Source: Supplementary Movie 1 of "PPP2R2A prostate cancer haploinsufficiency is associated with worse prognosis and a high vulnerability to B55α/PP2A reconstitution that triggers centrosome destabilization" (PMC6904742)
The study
The authors ask what the level of B55α does in prostate cancer cells. They use human prostate cancer lines with low B55α that carry a doxycycline (Dox)-inducible Flag-B55α, and compare cells with and without Dox for growth, cell cycle and chromosome behaviour.

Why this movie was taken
It is the untreated control (no Dox, so Flag-B55α is not induced) of a live-imaging pair; the other movie shows Dox-treated cells. The cells are most likely DU145-iB55α-EGFP-H2B, growing asynchronously (the text also mentions a PC3 version, but the matching figure uses DU145). EGFP-H2B (green) labels histone H2B and so shows chromatin and chromosomes; the cytoplasm, cell outline and spindle are not labelled. Single panel, confocal time lapse. Samples were tracked for 24–48 h in general; the frame interval and length of this clip, and its scale, are not given, and no clock or scale bar is seen in the first and last frames.

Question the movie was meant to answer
How do the chromosomes of uninduced cells behave over time, and if cells divide, how does division proceed and how long does it take?

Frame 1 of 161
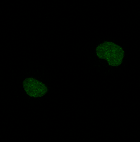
Two human prostate cancer cells, probably DU145, are in interphase, with their chromatin decondensed and enclosed in intact-looking nuclei. EGFP-H2B is built into nucleosomes, so it reports where the DNA is and how tightly it is packed. Here it is dim and finely mottled right up to smooth nuclear borders, with no threads, plate or separated chromosome masses that would mean mitosis.

One nucleus is a compact ovoid. The other is larger and kidney-shaped, with a deep notch in one side. Such notches often house the centrosome and Golgi in other cells, but neither is labelled here. The larger size could reflect replicated DNA, extra chromosomes (DU145 is aneuploid) or a flatter cell, and one optical section cannot separate these.

When such cells divide, Cdk1–cyclin B drives condensation and envelope breakdown. The spindle then aligns the chromosomes, and once the checkpoint is satisfied APC/C triggers their separation. PP2A-B55 removes many Cdk1 phosphates, so it must be held back for mitotic entry and released for exit. Without Dox these cells keep their low B55α, so this movie sets the baseline: whether they enter mitosis, how faithfully the chromosomes segregate, and how long each phase lasts.

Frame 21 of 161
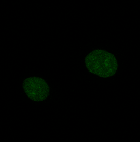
Both cells stay in interphase, but their nuclei round up and spread. The kidney-shaped nucleus loses most of its notch early, keeps a shallow dent for a while, then becomes a smooth oval from about frame 17. The notch was therefore a reversible deformation, not a fixed lobe, probably reflecting changing forces from the cytoskeleton on a compliant lamina. This nucleus also shifts toward its neighbour, which suggests that the cell is moving or repositioning its nucleus.

Each nucleus covers 35–38% more area than at the start, and about two thirds of that gain comes in the first nine frames, in both nuclei together. Growth through the cell cycle alone would not be expected to start so abruptly in two unrelated cells, so cell flattening or a focal shift toward the nuclear midplane probably contributes. Mean EGFP-H2B falls about 10%, mostly in the same early frames, then levels off, while the total signal in the section rises by about a fifth to a quarter. That fits more of each nucleus lying in the section and does not look like steady bleaching.

A few H2B-rich patches in the larger nucleus become clearer and persist, possibly heterochromatin. They are not the threads of prophase, so neither cell shows mitotic condensation yet.

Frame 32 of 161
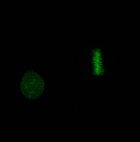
The cell with the larger nucleus enters mitosis, and its chromosomes reach a metaphase plate. Its chromatin stays interphase-like through frame 28. By frame 30, EGFP-H2B has resolved into coarse grains and short threads inside a still smooth nuclear border, which marks prophase, with the envelope probably still intact. At frame 31 the border is gone and the chromosomes form a ragged clump with arms projecting on all sides, so the envelope has probably broken down and the cell is in prometaphase. By frame 32 they form a compact plate seen edge-on, so the final alignment takes about one frame.

Cdk1–cyclin B probably drives this switch by activating condensin and disassembling the lamina, while Greatwall, through ENSA/ARPP19, restrains PP2A-B55. EGFP-H2B brightens because the same histones are packed more densely. Chromosome arms fringe the plate, but no chromosome lies clearly apart from it in this section. The unlabelled spindle should run perpendicular to the plate. This cell must have been in G2 shortly before, so replicated DNA probably contributed to its larger nucleus.

Its neighbour stays in interphase, as expected in an asynchronous culture.

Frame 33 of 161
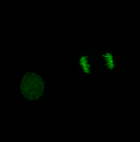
The dividing cell passes from metaphase to anaphase within one frame interval: its single plate has split into two sister chromosome sets, now about one plate length apart. The sets lie on opposite sides of the old plate, as expected if the spindle ran perpendicular to it. Chromosome arms trail inward, toward the midzone, as they do when kinetochores lead each set toward its pole.

Such a split implies a satisfied checkpoint: APC/C–Cdc20 probably destroyed securin and cyclin B, freeing separase to cut cohesin. The wide gap suggests that spindle elongation has added to poleward movement, though the poles are unlabelled. Falling Cdk1 activity should let the remaining PP2A-B55 begin removing mitotic phosphates.

One arm projects further inward from one set, probably a long or slightly trailing chromosome. No H2B-labelled bridge or isolated laggard is visible in this section, so low B55α has not prevented prompt, apparently orderly separation here. The neighbour remains in interphase.

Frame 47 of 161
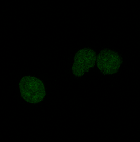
The dividing cell exits mitosis and rebuilds two daughter nuclei. Within one frame of anaphase, at frame 34, both chromosome sets have about doubled in area to ragged, mottled masses; by frame 35 they are dimmer and smoother with no separate arms, and expansion then slows. Prophase to decondensed daughters thus takes about four to five frames. With Cdk1 off, PP1 and PP2A-B55 probably strip mitotic phosphates, allowing envelope and lamina reassembly, and nuclear import then drives swelling. Low B55α evidently still supports prompt exit here.

The daughter nuclei approach one another between frames 38 and 42, then stay closely apposed but distinct. The daughters are probably respreading and recentring their nuclei after cytokinesis, but without a cell-outline marker a binucleate cell cannot be excluded.

One daughter nucleus has a cleft on the side facing its sister as soon as it re-forms (34–35). It deepens until the nucleus nearly pinches into two lobes at frame 40, then the connection broadens, arguing for a deformed soft nucleus rather than a micronucleus. Its sister becomes briefly lobed at frame 42, then rounds up. I see no bridge or micronucleus in this section. The neighbour remains in interphase.

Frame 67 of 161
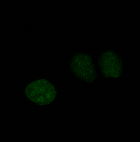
The daughters are in interphase, presumably early G1, and are still settling their nuclei after division. The two nuclei touch or nearly touch until about frame 50, then draw slightly apart. This fits two separately respreading cells, though it does not exclude a binucleate one. The lobed daughter nucleus gradually loses its deep constriction and becomes an oval with at most a shallow dent facing its sister, supporting the earlier reading of a soft, deformed nucleus, probably reshaped by the lamina and changing cytoskeletal forces. No micronucleus has appeared in this section. Both daughters' H2B signal fades and their edges blur while the neighbour stays bright, so they are probably leaving the focal plane rather than losing histone.

The neighbour's nucleus grows only about 7% in area. Its long axis swings by roughly 40 degrees and it shifts toward the daughters, so the nucleus or the whole cell is probably turning as it moves. From about frame 50 it keeps two H2B-rich patches on one side, probably heterochromatin, perhaps around nucleoli. The growth fits progress through S or G2, but flattening could also produce it. It shows no chromosome threads, so it has not visibly entered prophase.

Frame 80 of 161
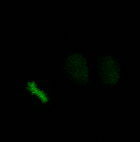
The second original cell enters mitosis and aligns its chromosomes in a metaphase plate. Its chromatin still looks interphase-like at frame 73, is coarser by 76, and by 78 forms prophase grains and short threads in a smaller, brighter nucleus. At frame 79 the nuclear outline is gone and the chromosomes form a ragged, cleft mass with splayed arms, so the envelope has probably broken down and the cell is in prometaphase. By frame 80 they form a plate, the same prophase–prometaphase–plate sequence at the same pace as in the first cell. Its earlier nuclear growth therefore probably did accompany S/G2 progress.

At frame 78 the nucleus tapers to a point with a tiny H2B-positive tip. Dynein-driven pulling near a centrosome, or the start of local envelope rupture, could produce this, but neither is labelled.

The plate is wider and more frayed at one end, where arms splay outward, but no chromosome lies apart in this section. Low B55α thus permits prompt alignment in both cells.

The daughter nuclei remain in interphase, dim and blurred, and have moved further apart, which favours two separate cells.

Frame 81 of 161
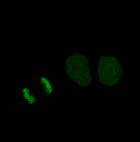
The second cell enters anaphase within one frame interval: its plate has split into two sister chromosome sets lying on either side of the old plate, nearly one plate length apart. It went from clear prophase (frame 78) to plate (80) to anaphase (81) in three frames, the same pace as the first cell. The checkpoint was therefore probably satisfied soon after alignment, letting APC/C–Cdc20 free separase to cut cohesin.

The set nearer the daughter nuclei bows toward its presumed pole, with the arms at its ends trailing inward, as expected when kinetochores lead and peripheral arms drag behind. The frayed end of the plate has left no visible laggard or bridge in this section. Both uninduced cells thus separate their chromosomes promptly and apparently cleanly with low B55α.

Both daughter nuclei abruptly sharpen and brighten together, too fast for new histone incorporation. This supports the focus explanation for their earlier fading, and shows them as intact, well-separated interphase nuclei, one still shallowly dented.

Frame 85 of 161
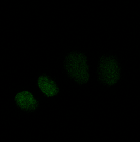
The second cell exits mitosis and rebuilds two daughter nuclei. Within one frame of anaphase, both compact chromosome sets have swollen into coarsely mottled, ragged-edged masses without distinct arms, consistent with telophase or very early G1. Most of the expansion happens in that step, as in the first cell; by frame 84 the borders are smoother, probably as the envelope and lamina assemble and import fills the nuclei. PP1 and the remaining PP2A-B55 probably drive this by reversing Cdk1 phosphorylation. Prophase to decondensed daughters takes about four frames, so low B55α again permits prompt exit.

The nucleus nearer the older daughters has a small H2B-positive projection toward the midzone at frame 82, which is gone by 84. It may be a trailing arm being absorbed into the nucleus, or it may have left this section; no bridge or micronucleus is visible. The other daughter becomes two-lobed at frame 84, as in the first division, suggesting a soft young nucleus. Its apparent rounding at 85 is uncertain because all four nuclei dim together, indicating a focus shift. The older daughters stay in interphase.

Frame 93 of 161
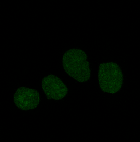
The second cell's daughters settle into interphase, presumably early G1, so both original cells have now produced two daughters with decondensed chromatin. All four nuclei sharpen together at frame 89, which confirms that the preceding dimming was a focus shift and makes nuclear growth before then hard to judge. In focus, the younger nuclei are about a quarter to a third smaller in area than the older daughters and have coarser chromatin, as expected if nuclear import and chromatin decompaction are still under way.

Neither younger nucleus is now two-lobed, although the outer one is briefly dented at frames 91–92, which supports a soft nucleus rounding out. The inner one shows a dim H2B-positive bump from about frame 90, on the same side, facing its sister, as its midzone projection at frame 82. That projection may therefore have persisted outside the section, as a chromatin-containing fold or bleb. The younger nuclei nearly touch at frames 89–90, then separate by 93 as the inner one moves toward the older pair. The first daughters did the same, which probably reflects respreading and migration after cytokinesis.

One older daughter keeps a small notch facing its sister, so this deformation is more stable. No separate micronucleus, bridge or renewed condensation is visible in this section.

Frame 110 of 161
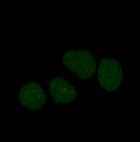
One older daughter rotates its nucleus while all four cells remain in interphase. Its notch swings from facing its sister to facing the younger daughters, more than a quarter turn, fastest between frames 99 and 107. The long axis turns with it, so this is one persistent notch on a turning nucleus rather than a new dent, and contact with the sister need not explain it. In other cells, dynein on microtubules turns nuclei through LINC complexes; that could be happening here, although the whole cell might be turning. The notch also deepens midway, again suggesting a pliable envelope under load. By 110 this nucleus has almost reached its sister's.

The younger nuclei enlarge modestly, as expected from continuing import and decompaction in G1, and both shift toward the older pair, which suggests migration. The inner one keeps a small H2B-positive corner, continuous with the nucleus, so probably a bleb or fold rather than a micronucleus. None shows mitotic condensation.

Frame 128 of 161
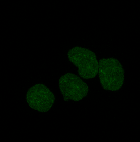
The four interphase cells gather into a tighter cluster, probably by migration, perhaps followed by cell-cell adhesion as in other epithelial cultures; membranes and junctions are unlabelled. The older daughters' nuclei meet at about frames 119–122 and stay closely apposed. The inner younger nucleus moves toward them until only a narrow gap remains, and its sister follows mainly after frame 119.

The notched nucleus turns only slightly further, so its fast rotation has ended. Its notch deepens into a kidney shape like its mother's at the start, which again suggests local cytoskeletal pressure on a pliable lamina, possibly around an unlabelled centrosome.

The inner younger nucleus keeps its corner as a dim H2B-positive nub, clearest around frames 116–119, on the side away from its net movement. It stays attached, which favours a chromatin-containing bleb or fold over a micronucleus; its dimness suggests thin or loosely packed chromatin. This nucleus grows slightly, and none shows mitotic condensation.

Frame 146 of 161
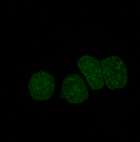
The four cells remain in interphase while the older pair packs together more tightly. Their nuclei first meet near a corner, then by frames 143–146 lie flank to flank with only a thin dark seam between them. Meanwhile the notched nucleus straightens, mostly between frames 134 and 143, into a narrower oval with a shallow dent. Its notch was therefore long-lived but reversible, like its mother's. Crowding by the cells on both sides, or relaxed cytoskeletal pressure, could reshape the pliable lamina this way.

The younger sisters' nuclei close to a narrow gap by frame 143 and part again by 146, so this contact is transient, probably between motile cells. As they part, the inner nucleus turns slightly, carrying its dim H2B-positive nub with it, which further supports an attached bleb or fold. Its sister shows a tiny projection at 146, too brief to interpret.

None shows condensation; the older daughters have gone about 113 frames since anaphase, so interphase far outlasts the few-frame mitoses.

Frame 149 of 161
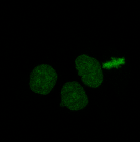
The un-notched older daughter enters mitosis, completing the movie's first full division-to-division cycle. Its chromatin coarsens into fine threads inside a smooth border at frame 147. By 148 it forms thick, separate threads with a ragged outline, so the envelope has probably broken down, and by 149 the chromosomes form a compact plate. Congression from prometaphase thus fits within about one frame, as fast as in its mother. Arms fringe the plate, but no chromosome lies apart in this section. About 116 frames separate this metaphase from its birth at anaphase.

Its sister stays in interphase, which argues strongly against the earlier binucleate possibility, since nuclei sharing cytoplasm usually enter mitosis together. The sister's nucleus broadens and its notch deepens again, possibly because crowding eases as the dividing cell rounds up, though no outline is labelled.

The younger daughters remain in interphase; the inner one keeps its attached nub, while the outer one's tiny projection has gone.

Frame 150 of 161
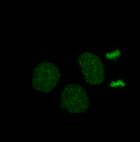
The older daughter enters anaphase within one frame of forming its plate, separating its sister chromatids about 117 frames after its own birth at anaphase. It goes from prophase threads (147) to anaphase in three frames, matching both earlier divisions, so the checkpoint was probably satisfied quickly again. The two H2B-dense sets lie roughly parallel, more than one plate length apart, and each is shorter than the plate was. That suggests late anaphase, with chromosomes gathered near the poles and spindle elongation probably adding to the distance.

One set has travelled much farther from the old plate than the other, perhaps because the spindle or whole cell shifted, since neither is labelled. A short arm trails toward the midzone, but no bridge or laggard is visible in this section. Low B55α thus permits orderly separation in a second generation.

The interphase sister's nucleus narrows and nearly loses its notch again, possibly squeezed as the dividing cell elongates alongside. The younger daughters stay in interphase, the nub still attached.

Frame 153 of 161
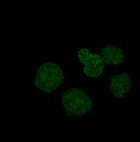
The granddaughter pair leaves mitosis and rebuilds two nuclei, while the notched interphase cell beside them deforms sharply and may be starting prophase. Within one frame of late anaphase, both H2B-dense sets swell into dim, mottled masses. They round up with ragged edges by frame 152 and become smoother and larger by 153, probably as PP1 and PP2A-B55 reverse Cdk1 phosphorylation and nuclear import resumes. From prophase this takes about five frames, as in the first generation, and I see no bridge or micronucleus in this section. The trailing arm has probably been absorbed.

The notched nucleus re-forms its dent by frame 151, deepens it, then at 153 is pinched from both sides into unequal, broadly connected lobes. It is also smaller, brighter and grainier, like the second cell before prophase, so early condensation is likely, although compression or a different section could contribute. Cytoskeletal force on a weakening lamina could cause the waist.

The younger daughters remain in interphase, and the inner one's nub stays attached.

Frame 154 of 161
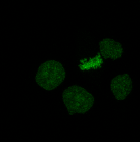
The notched older daughter enters mitosis, which confirms the suspected prophase, and gathers its chromosomes into a plate within one frame. The smaller, grainier nucleus at 153 was therefore mainly early condensation, and its waist probably formed as the lamina weakened. Both lobes have given way to a single H2B-dense plate, so the spindle has collected the chromosomes as one set. Envelope breakdown and most of congression fall inside one interval. The three earlier divisions each showed a separate prometaphase frame between prophase and plate, so this frame has probably caught the cell at the end of that same step.

The plate is broader and more ragged than the sister's. A small clump protrudes beside one end and an arm extends from the other, so this is probably late prometaphase or early metaphase, with some chromosomes still being aligned. The checkpoint should hold anaphase until they attach.

This cell reaches its plate about 121 frames after its birth, five frames behind its sister, so cycle lengths match closely. The granddaughter nuclei stay decondensed, and the younger daughters remain in interphase.

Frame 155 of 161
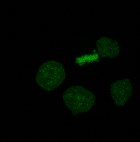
The notched older daughter tightens its chromosomes into a better-aligned metaphase plate. The plate is about a quarter narrower and less ragged than at 154, and the clump beside one end has been drawn in, which supports the late-prometaphase reading. Kinetochore microtubules and chromokinesins probably provide this final centring; a slight plate rotation suggests the unlabelled spindle is turning.

Alignment still looks incomplete. A small H2B-dense spot lies just off the end nearest a granddaughter nucleus, where an arm protruded before, and a dimmer bulge flanks the other end. The spot could be an unaligned chromosome, or an arm joined to the plate outside this section. A checkpoint still waiting on attachments would hold anaphase here, but there is no delay to explain: the tight plate comes two frames after prophase, just as in the three earlier divisions.

The granddaughter nuclei become smoother and move further apart, probably as early G1 cells respread. The younger daughters remain in interphase, the nub still attached.

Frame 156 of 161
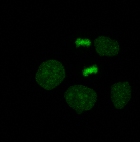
The notched older daughter enters anaphase, completing its own division-to-division cycle about 123 frames after its birth, six frames behind its sister. Its plate has given way to two compact H2B-dense sets, about one and a quarter plate lengths apart. One set lies roughly 40% farther from the old plate than the other, a milder version of the asymmetry in the sister's anaphase, perhaps because the spindle or cell is shifting. Each set is shorter than the plate was, which suggests late anaphase, with spindle elongation probably adding to poleward movement.

The off-plate spot has left no laggard or bridge in this section, so it was either a projecting arm or a chromosome that aligned in time. Checkpoint silencing probably then let APC/C–Cdc20 release separase. The sets lie about 20 degrees out of parallel, and short arms trail inward at their ends.

Prophase to anaphase again took three frames, as in the other three divisions. All four divisions with low B55α have separated promptly. The other four nuclei remain in interphase, the nub still attached.

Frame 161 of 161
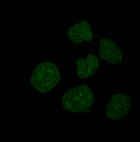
The last granddaughter pair exits mitosis, leaving six interphase nuclei from the two starting cells. Within one frame of anaphase, both compact chromosome sets swell into dimmer, mottled nuclei, probably as mitotic phosphates are removed and the envelope re-forms; later growth is slower. Prophase to decondensed daughters takes about four to five frames, as before, and no bridge or micronucleus is visible in this section.

Both new nuclei become lobed. One is indented from the start, while the other is round at first and dents by frame 159. By 161 the clefts roughly face each other across the old midzone, possibly where centrosomes or microtubule bundles press on soft young nuclei, though neither is labelled.

The younger original daughters stay in interphase, as expected only 80 frames after anaphase, when the older pair needed 117–123. The attached nub swings around as its nucleus turns. With low B55α, all four divisions were prompt and apparently orderly, a baseline for the Dox-treated cells.

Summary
Two human prostate cancer cells without induced B55α produce six cells through four divisions over 161 frames. EGFP-H2B shows each nucleus spending most of its time with decondensed chromatin, then passing rapidly through mitosis. The first cell goes from prophase (30) to prometaphase (31), metaphase (32), anaphase (33) and decondensed daughters (34–35). The second follows the same course at 78, 79, 80, 81 and 82–84. The first cell's daughters divide again, reaching anaphase at 150 and 156, which is 117 and 123 frames after their birth. The second cell's daughters are still in interphase at the end, 80 frames after theirs.

Cdk1–cyclin B probably drives condensation and envelope breakdown, the spindle aligns the chromosomes, and APC/C then releases separase. PP1 and the remaining PP2A-B55 probably reverse Cdk1 phosphorylation so nuclei can re-form. None of these proteins is labelled. Between divisions, nuclei grow, shift, turn and deform, while the cells gather loosely, probably by migration and respreading.

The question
The movie answers chromosome behaviour fairly clearly and duration only partly. In all four divisions, chromosomes align and separate into two sets (32–33, 80–81, 149–150, 155–156), with no visible bridge, isolated laggard or micronucleus. The off-plate spot at 155 leaves no trace at 156. Prophase to anaphase takes three frames every time, and nuclei decondense one or two frames later. If the clip spans 24–48 h, three frames would be roughly 27–54 min and the full cycle about 18–37 h, but the interval is not given. Coarse sampling and a single section could miss brief or out-of-plane errors.

The paired Dox movie, with the same frame count, looks very different. One cell is on a plate at frame 1 and the other enters mitosis at about frame 23 and forms a plate at once. Neither shows an orderly anaphase: their chromosomes scatter, stay condensed for dozens of frames, and end as clumped or fading chromatin. Alignment therefore still occurs, while clean separation and exit are lost. A few cells per condition cannot establish rates or show how B55α acts.

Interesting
First, young nuclei become lobed after three of the four divisions (34–50, 84, 157–161), with clefts often facing the sister. The earlier ones mostly smooth out, though one daughter later carries a long-lived notch. B55α depletion in human cells delays envelope re-formation, and in Drosophila PP2A-B55 helps recruit the envelope factor BAF, but that role is unknown in humans (PMC9576876). Low B55α might thus hinder reassembly, or cytoskeletal force may indent soft nuclei. A nucleus in the Dox movie is also lobed before it enters mitosis, so lobing is not confined to uninduced cells. Scoring re-forming nuclei with lamin, BAF and microtubule markers, across a range of B55α levels, would test this.

Second, one younger daughter keeps a dim H2B-positive nub from about 90 to 161 that moves with its nucleus. It appears on the side where a projection faced the midzone at 82, so it may descend from a trailing arm. Its dimness fits a bleb: in other work blebs have low DNA density and, in DU145, less DNA than micronuclei (PMC11883270), although its small size would also dim it. DU145 blebs keep their lamin B1 in that study, so three-dimensional imaging with an import reporter would be a better test for rupture than lamin B1 staining.

Third, the older sisters divide only six frames apart after 117 and 123 frames, although one nucleus notched and turned and the other did not. Inherited regulators could set similar timing, but one pair is weak evidence. Many lineages with FUCCI and a Cdk2 sensor would test it.

